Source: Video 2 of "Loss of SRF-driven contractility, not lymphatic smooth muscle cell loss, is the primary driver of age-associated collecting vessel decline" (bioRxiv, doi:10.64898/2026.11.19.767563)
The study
The authors study the smooth muscle cells around collecting lymphatic vessels in mouse ear skin. SRF is known to drive contractile genes in blood vessel smooth muscle. They delete Srf in mural cells (Pdgfrb-CreERT2, tamoxifen at postnatal days 1-3) and examine the collecting vessels.

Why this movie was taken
To view individual cells on the vessel wall in living, anaesthetised mice by multiphoton intravital microscopy. Left panel (Ctrl): control, Srf-heterozygous in the mTmG reporter crosses; right panel (Srf-KO): Srf deleted. Green is membrane-targeted eGFP in Cre-recombined cells (mTmG reporter); this Cre also labels other mural cells and lymphatic fibroblasts. Fluorescent dextran injected under the ear skin marks the vessel lumen, apparently the magenta; the white specks are not explained. Methods give 0.84 s per image; the printed clock (min:sec) runs from 00:00 to 01:59. Scale bar 25 µm. Age at imaging is not stated.

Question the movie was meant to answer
What movement, if any, do the labelled cells and the vessel show over time in each genotype?

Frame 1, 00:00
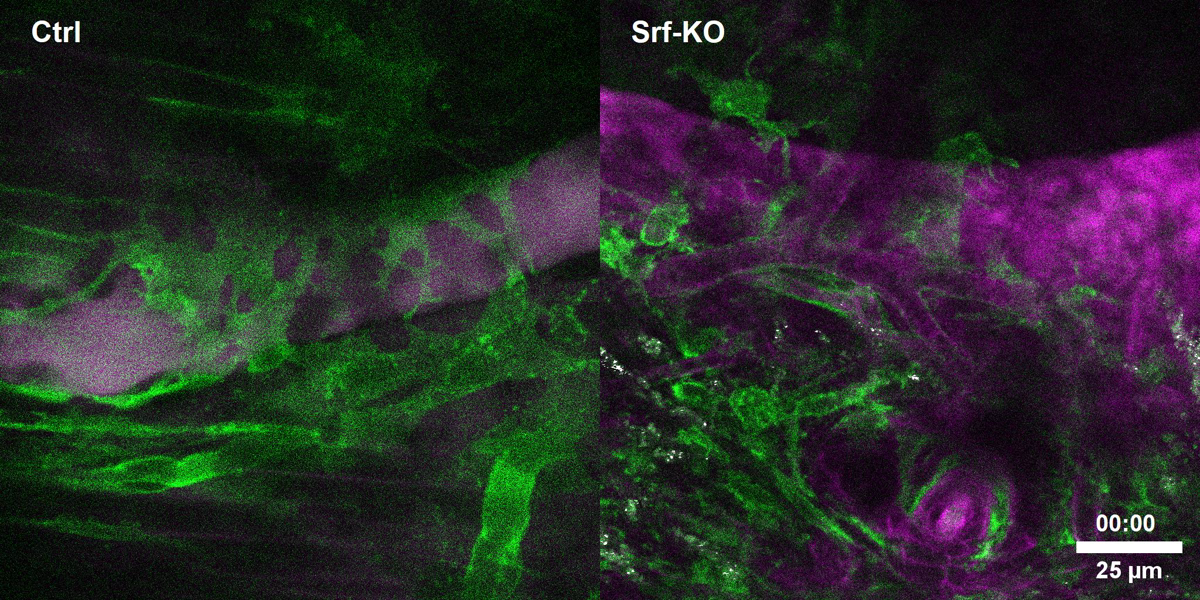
A collecting lymphatic vessel in ear skin is an endothelial tube that carries lymph onward between one-way valves, wrapped by a loose coat of lymphatic muscle cells. From work on other collectors, these cells fire spontaneous action potentials, calcium enters, and actomyosin shortens the coat so that the vessel narrows in rhythmic strokes. SRF, with its cofactors, drives contractile genes such as smooth muscle actin and myosin in blood vessel muscle; the experiment asks whether lymphatic muscle without Srf still moves the wall.

In the control, dextran fills the lumen and eGFP-labelled membrane spreads over much of the wall as a broad, perforated sheet, its rounded gaps showing where recombined cells leave the wall uncovered or unlabelled. Elongated labelled cells beside the vessel could be fibroblasts or blood vessel mural cells, since this Cre marks those too.

In the Srf-KO, the dextran-filled vessel carries patchier label, with compact, short-branched cells at its margin and little continuous covering. Dextran also appears in the surrounding tissue, perhaps from the injection, and the concentric structure nearby is probably a hair follicle. Different fields and depths could exaggerate the contrast in coverage. One frame cannot show whether either vessel is relaxed or mid-stroke, so these are the starting shapes against which to judge contraction.

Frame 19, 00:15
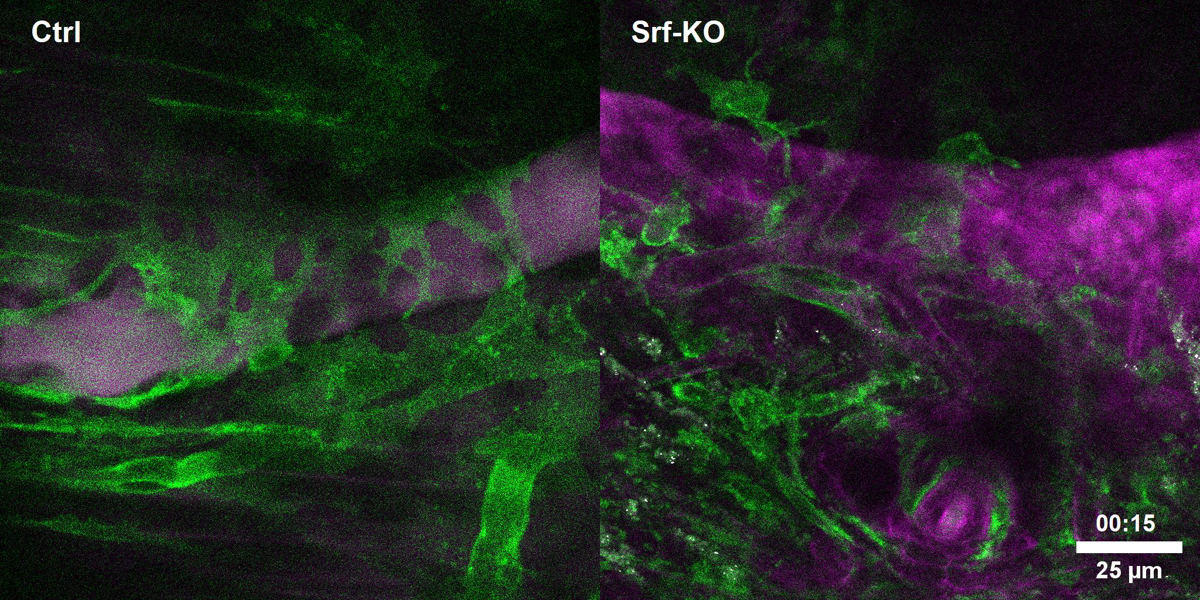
The control lymphatic muscle stays mostly relaxed in these 15 seconds, but one small part of it begins to pull. The dextran-filled bulge keeps its width to within about 0.3 µm, so there is no stroke of the vessel. In the narrower stretch, where a thin labelled process reaches the vessel margin, that process and the lumen edge under it creep inward by about 0.3 to 0.5 µm from roughly 00:11, while the wall on either side stays put. A movement so confined probably comes from one muscle cell, or part of one, shortening. In other mouse collectors, muscle cells show localized calcium transients between strokes that do not spread to their neighbours (PMC12425481), which could produce such a tug, although calcium is not reported here.

In the Srf-KO, the wall and the short-branched cells at its margin stay in place. Because the control has moved only slightly and locally, this short stillness cannot yet be attributed to loss of Srf.

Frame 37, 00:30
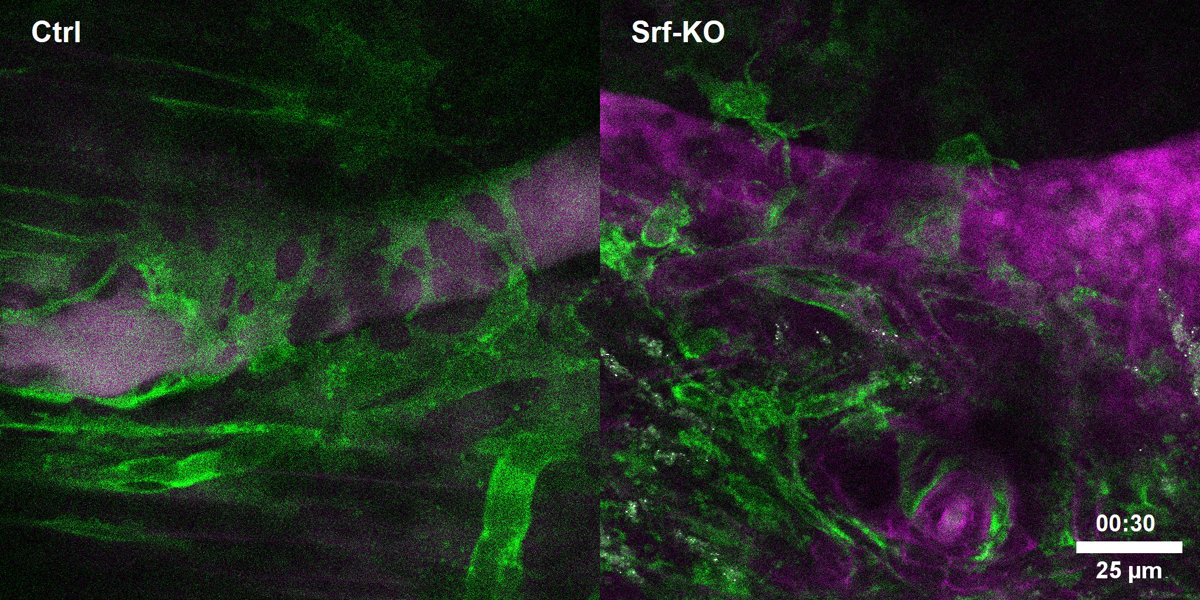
The control muscle along the bulge gives its first local twitch. At about 00:17 a short length of the labelled lower margin, toward the narrower stretch, moves roughly 0.5 µm into the lumen within a second or two, then eases back over about 10 seconds. The margin farther out along the bulge barely moves, and so does the neighbouring strand outside the vessel, so this is muscle pulling on its own piece of wall rather than tissue moving as a whole. Fast shortening and slow release suit a brief activation followed by passive refilling, but no calcium signal tests that. The process that twitched earlier in the narrower stretch relaxes over the same period. A labelled process crossing the bulge's upper edge also shifts by about half a micrometre around 00:24, perhaps as neighbouring wall relaxes.

The Srf-KO branched cells show no such jerk and return. They begin to shift by 0.1 to 0.2 µm together with everything around them, which fits slow drift. The control muscle is therefore active in small units, without a stroke of the entire vessel.

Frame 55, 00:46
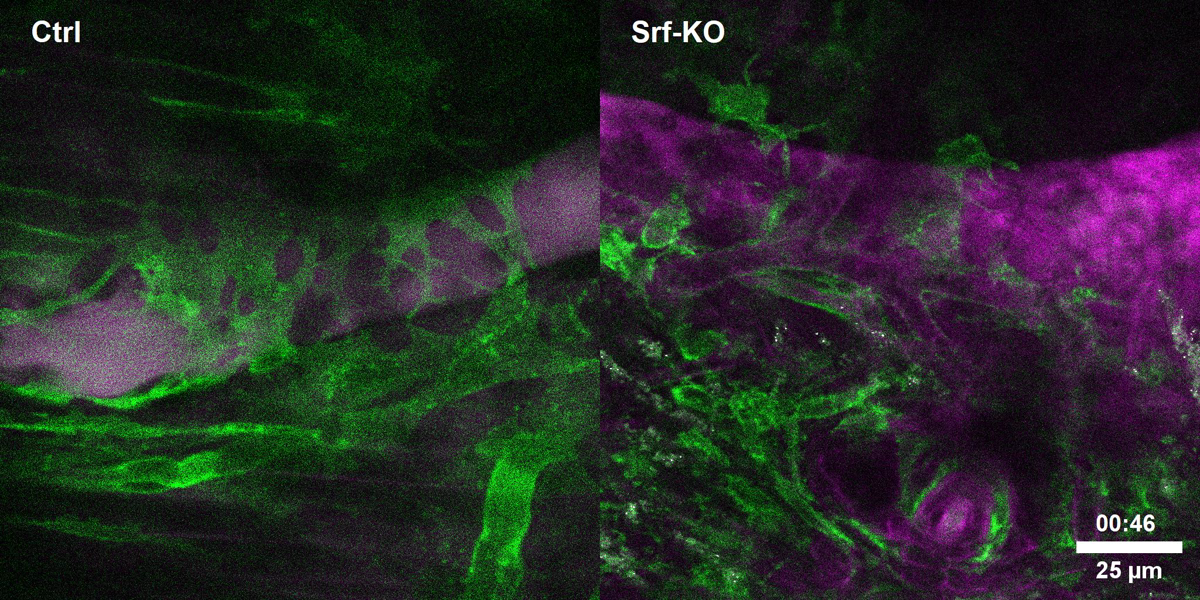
The control bulge relaxes and fills slightly, then the muscle farther along the vessel starts to contract. From about 00:30 to 00:45 the labelled lower margin of the bulge eases outward by roughly 0.4 µm and the lumen behind it widens a little, as expected when tone falls and lymph pressure pushes the wall out. Near 00:44 the stretch beyond the narrower part begins to narrow: its lower margin and the labelled bands crossing it start to move inward, while the bulge stays wide. The two regions are thus not in step. That argues against a shift of the whole field and suggests that separate groups of muscle cells can act independently here.

In the Srf-KO, vessel, branched cells and surrounding tissue creep together by about 0.4 µm in all, without any abrupt movement, which fits drift.

Some of the smaller dark ovals in the control sheet, roughly 6 by 10 µm, could be nuclei, which membrane-targeted eGFP leaves dark, rather than wall left uncovered.

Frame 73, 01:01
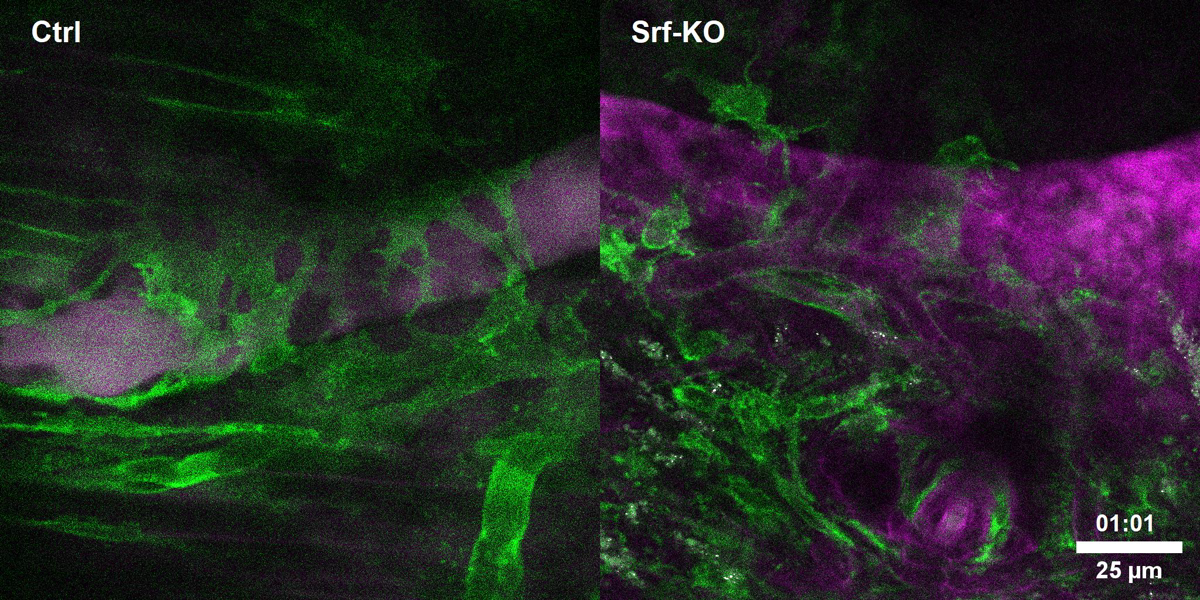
The control vessel contracts in two places in turn. The stretch beyond the narrower part narrows first: both of its margins move inward, taking the lumen from about 25.0 to 23.9 µm at one crossing by 00:51, and it then slowly widens again. At about 00:54 the muscle along the bulge follows. Its labelled lower margin moves roughly 1 µm into the lumen, reaches its innermost position near 00:57 to 00:58, and is most of the way back by 01:01. The neighbouring strand outside moves only about 0.3 µm and the labelled tube below stays still, so focus drift or tissue motion cannot explain the movement.

The two regions lie some 85 µm apart, yet contract almost 10 seconds apart. In other mouse collectors a nearly synchronous calcium flash runs along the muscle before each stroke (PMC12425481), so this delay fits weakly coupled local contractions better than one conducted wave.

In the Srf-KO, branched cells and wall show no inward step and return, only slow drift shared with their surroundings. A difference in contractile behaviour is now emerging.

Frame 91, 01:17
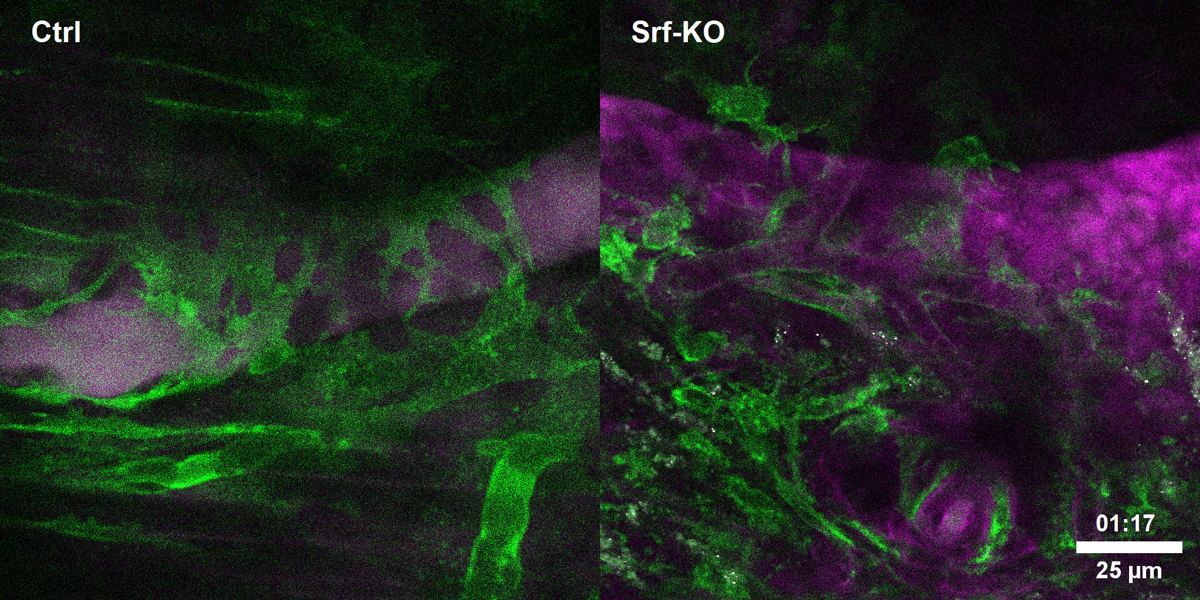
The control muscle gives smaller local twitches as it recovers from its contraction. The lower margin of the bulge dips inward again by about 0.4 µm between 01:04 and 01:09, mainly near its junction with the narrower stretch, and then moves outward toward a fuller shape by 01:17. The process in the narrower stretch that tugged at the wall in the first seconds does so again from about 01:07 to 01:15, by roughly half a micrometre at the same spot. Its return points to a particular cell or cell part that repeatedly activates. Such tugs are too small and confined to pump much lymph by themselves; they could reflect subthreshold activity between larger strokes, as the localized diastolic calcium transients seen in other mouse collectors suggest (PMC12425481).

The brightly labelled tube below, probably a blood vessel coated by mural cells, keeps its place.

In the Srf-KO, the branched cells and margin stay attached and drift slowly with the tissue. The dextran mottling keeps its pattern, so it gives no evidence of cells carried along by lymph.

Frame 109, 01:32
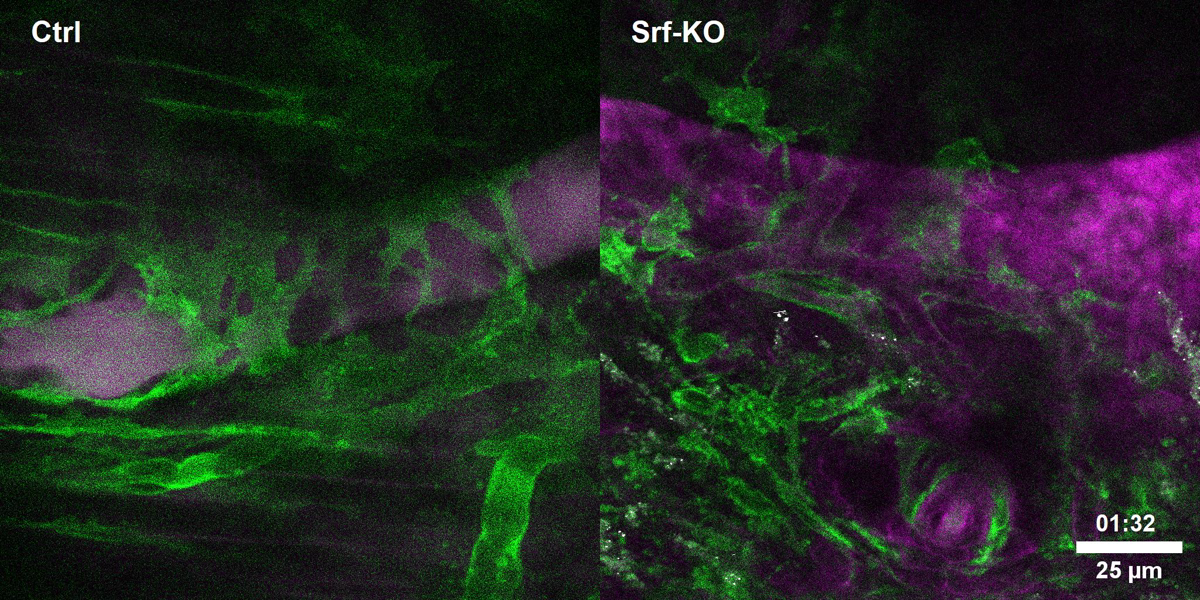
The control bulge fills to near its widest and then its muscle contracts locally again. By about 01:25 the lower margin sits 0.5 to 1 µm farther out than at the start. From about 01:27 a length of that margin near the narrower stretch moves inward by 0.5 to 0.9 µm, and by 01:32 the adjacent piece of wall, nearer the narrower stretch, is drawn in as well. Shortening therefore appears to be handed from one piece of the coat to the next over a few seconds, perhaps from cell to neighbouring cell, while the margin farther out along the bulge hardly moves. The strand outside and the tube below stay put, so this is not a focus shift. Only a little of the circumference shortens, so lumen width changes little away from that spot.

In the Srf-KO, the branched cells stay attached and the wall makes no matching inward steps. Its slow creep is largely shared by the tissue around it. A stable calibre here probably depends on filling pressure, matrix and tethering, and does not show that the Srf-deficient muscle generates tone.

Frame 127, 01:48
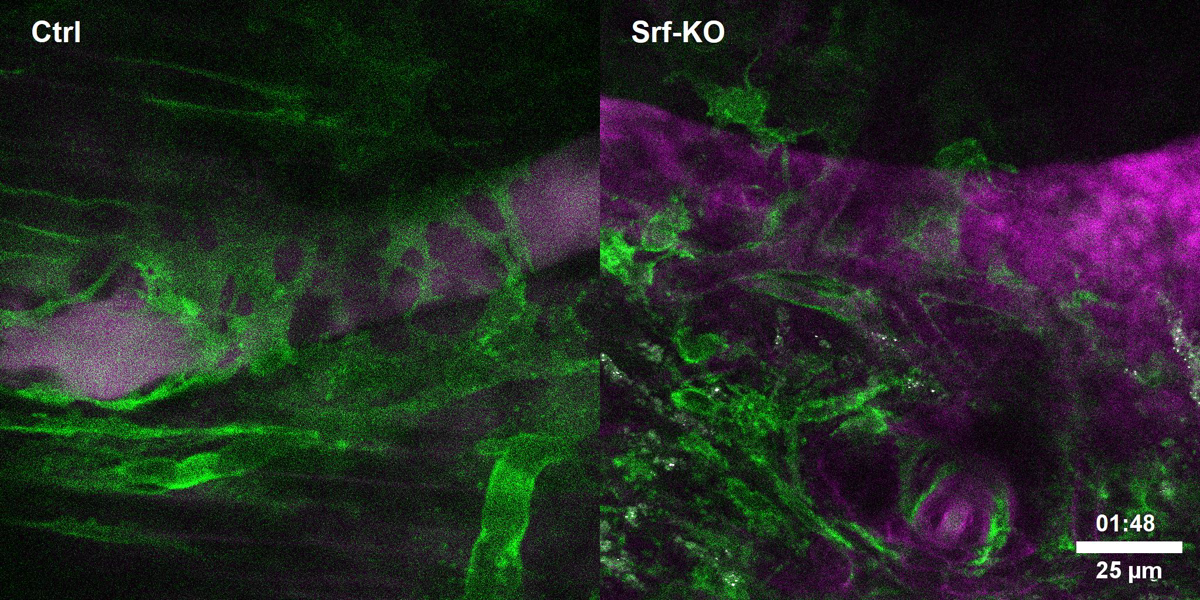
The control muscle relaxes from one local contraction and makes a sharper one. The margin drawn in at 01:32 is nearly back by 01:38. At about 01:41 a piece of wall some 15 µm long, where the bulge meets the narrower stretch, moves inward by up to about 1.8 µm within two to three seconds, then returns by about 01:48. The bulge margin just beyond that piece moves far less, so the pull comes from one or a few muscle cells. The process in the narrower stretch tugs inward at about the same time.

The Srf-KO branched cells make no comparable movement.

The broad control sheet and the compact Srf-KO cells keep their general forms through all of this, so the contrast between them is not a matter of contraction phase. It probably reflects lasting differences in spreading or coverage, perhaps because SRF also supports actin cytoskeletal genes. Field, depth or cell type could still contribute: in adult collectors, this Cre recombined only a minority of muscle cells along with fibroblast-shaped cells (PMC12425481). The reporter also does not prove that each cell lost Srf.

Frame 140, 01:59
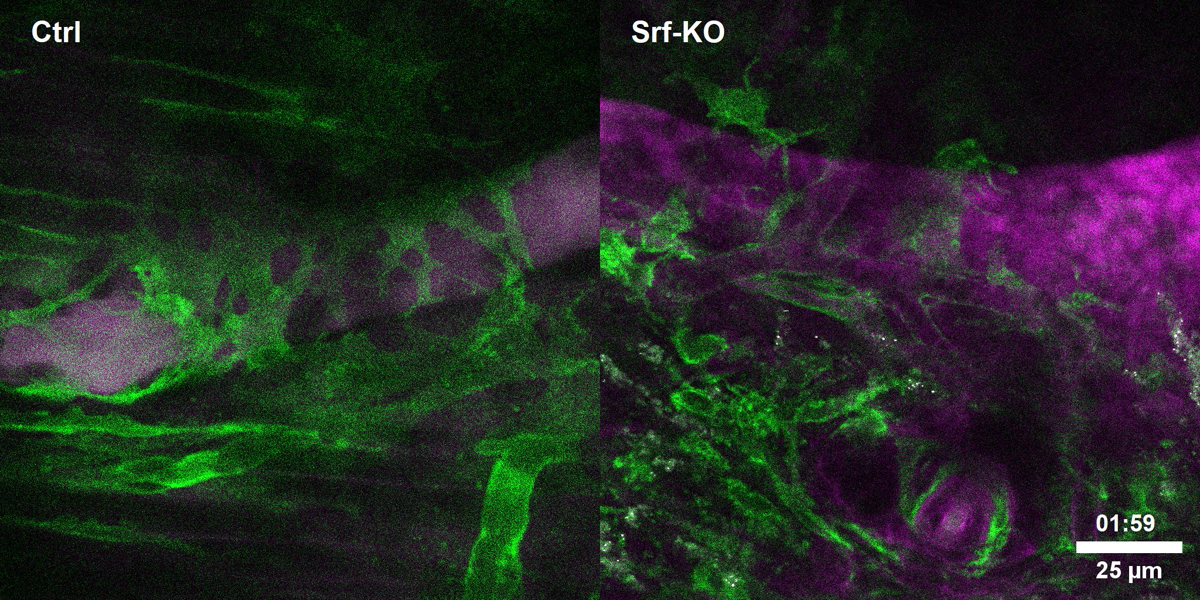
The control muscle makes its strongest contraction as the movie ends. From about 01:55 the wall around the bulge pulls in within two to three seconds: the labelled lower margin moves 1 to 3 µm into the lumen, the sheet over the upper edge moves about half a micrometre the other way, and the dark ovals between them slide about 1 µm toward the bulge. The lumen narrows from about 24.2 to 22.3 µm at its widest crossing and from 16 to 13 µm nearer the narrower stretch. Opposite walls approaching each other, by amounts that fall off with distance, point to shortening muscle rather than tissue moving through the optical section. The strand just outside follows by only about 0.7 µm, probably because it is tethered to the wall. In the last frames the margin begins to ease back, but refilling is not recorded.

The Srf-KO branched cells and wall make no such movement to the end.

Control muscle thus combines confined twitches with contractions of a longer stretch, whereas none is detectable in this Srf-KO field. That fits a contractile defect after Srf loss, although only one field per genotype is shown.

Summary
Collecting lymphatics in ear skin carry lymph through an endothelial tube whose muscle coat, in other collectors, fires spontaneous action potentials and narrows the lumen in rhythmic strokes. SRF drives contractile genes in blood vessel muscle, and its loss weakens arterial contraction (PMC12002835).

The control coat, a broad perforated sheet, is active throughout. Small parts of it tug the wall inward by 0.3 to 1.8 µm and release it: a process in the narrower stretch from about 00:11, 00:47, 01:07 and 01:38, and the bulge margin at about 00:17, 01:04, 01:27 and 01:41. Larger contractions narrow a stretch beyond the narrower part from about 00:44, then the bulge at 00:54, and the bulge most strongly from 01:55, when its lumen loses about 8% at the widest crossing and more nearby. Inward movement takes a few seconds and relaxation is usually slower.

The Srf-KO wall, with patchier label and compact, branched cells, shows no inward step and return. Its field creeps about 1 µm in one direction over two minutes. The vessel's upper margin shifts 1.3 to 2 µm the same way, without relaxing, so drift explains much of it.

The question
Control muscle shows both confined twitches, probably of one or a few cells, and repeated, irregular contractions of longer stretches; Srf-KO cells show no detectable contractile movement. The frames near 00:51, 00:58, 01:43 and 01:58 show control contractions against relaxed frames near 00:43, 01:25 and 01:54. The strand and labelled tube beside the vessel move little or not at all, which argues against focus or tissue motion.

This supports impaired contraction after Srf loss, although movements below about 0.3 µm could be missed in the Srf-KO and there is one field per genotype. In the study's companion lower-power recording, another control collector narrows repeatedly, about every 10 to 35 seconds, while the Srf-KO vessels show no such oscillation. Neither recording separates missing contractile protein from failed excitation; in gut muscle SRF also acts through L-type calcium channels (PMC5289827).

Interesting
1. Control contractions are poorly synchronized: two regions about 85 µm apart contract nearly 10 seconds apart, and single spots twitch alone. In other collectors a nearly synchronous calcium flash precedes each stroke, while localized calcium transients stay within cells (PMC12425481). The twitches may be the mechanical trace of such local activity, or weak coupling under anaesthesia. I am confident of the timing, not the cause. Calcium imaging in labelled muscle with wall tracking would test it.

2. Some Srf-KO branched cells extend processes away from the vessel instead of spreading over it. They could be muscle cells that failed to spread or adopted another state, or lymphatic fibroblasts. I am confident of the shape, not the identity. Three-dimensional imaging with smooth muscle actin, a fibroblast marker and SRF staining would test this.

3. Persistent dark, rounded mottling lies within the Srf-KO dextran signal and keeps its pattern for two minutes. This suggests wall or overlying cells, or adherent leukocytes, rather than cells carried in lymph; confidence in their identity is low. Depth stacks with endothelial, nuclear and CD45 labels would locate it.

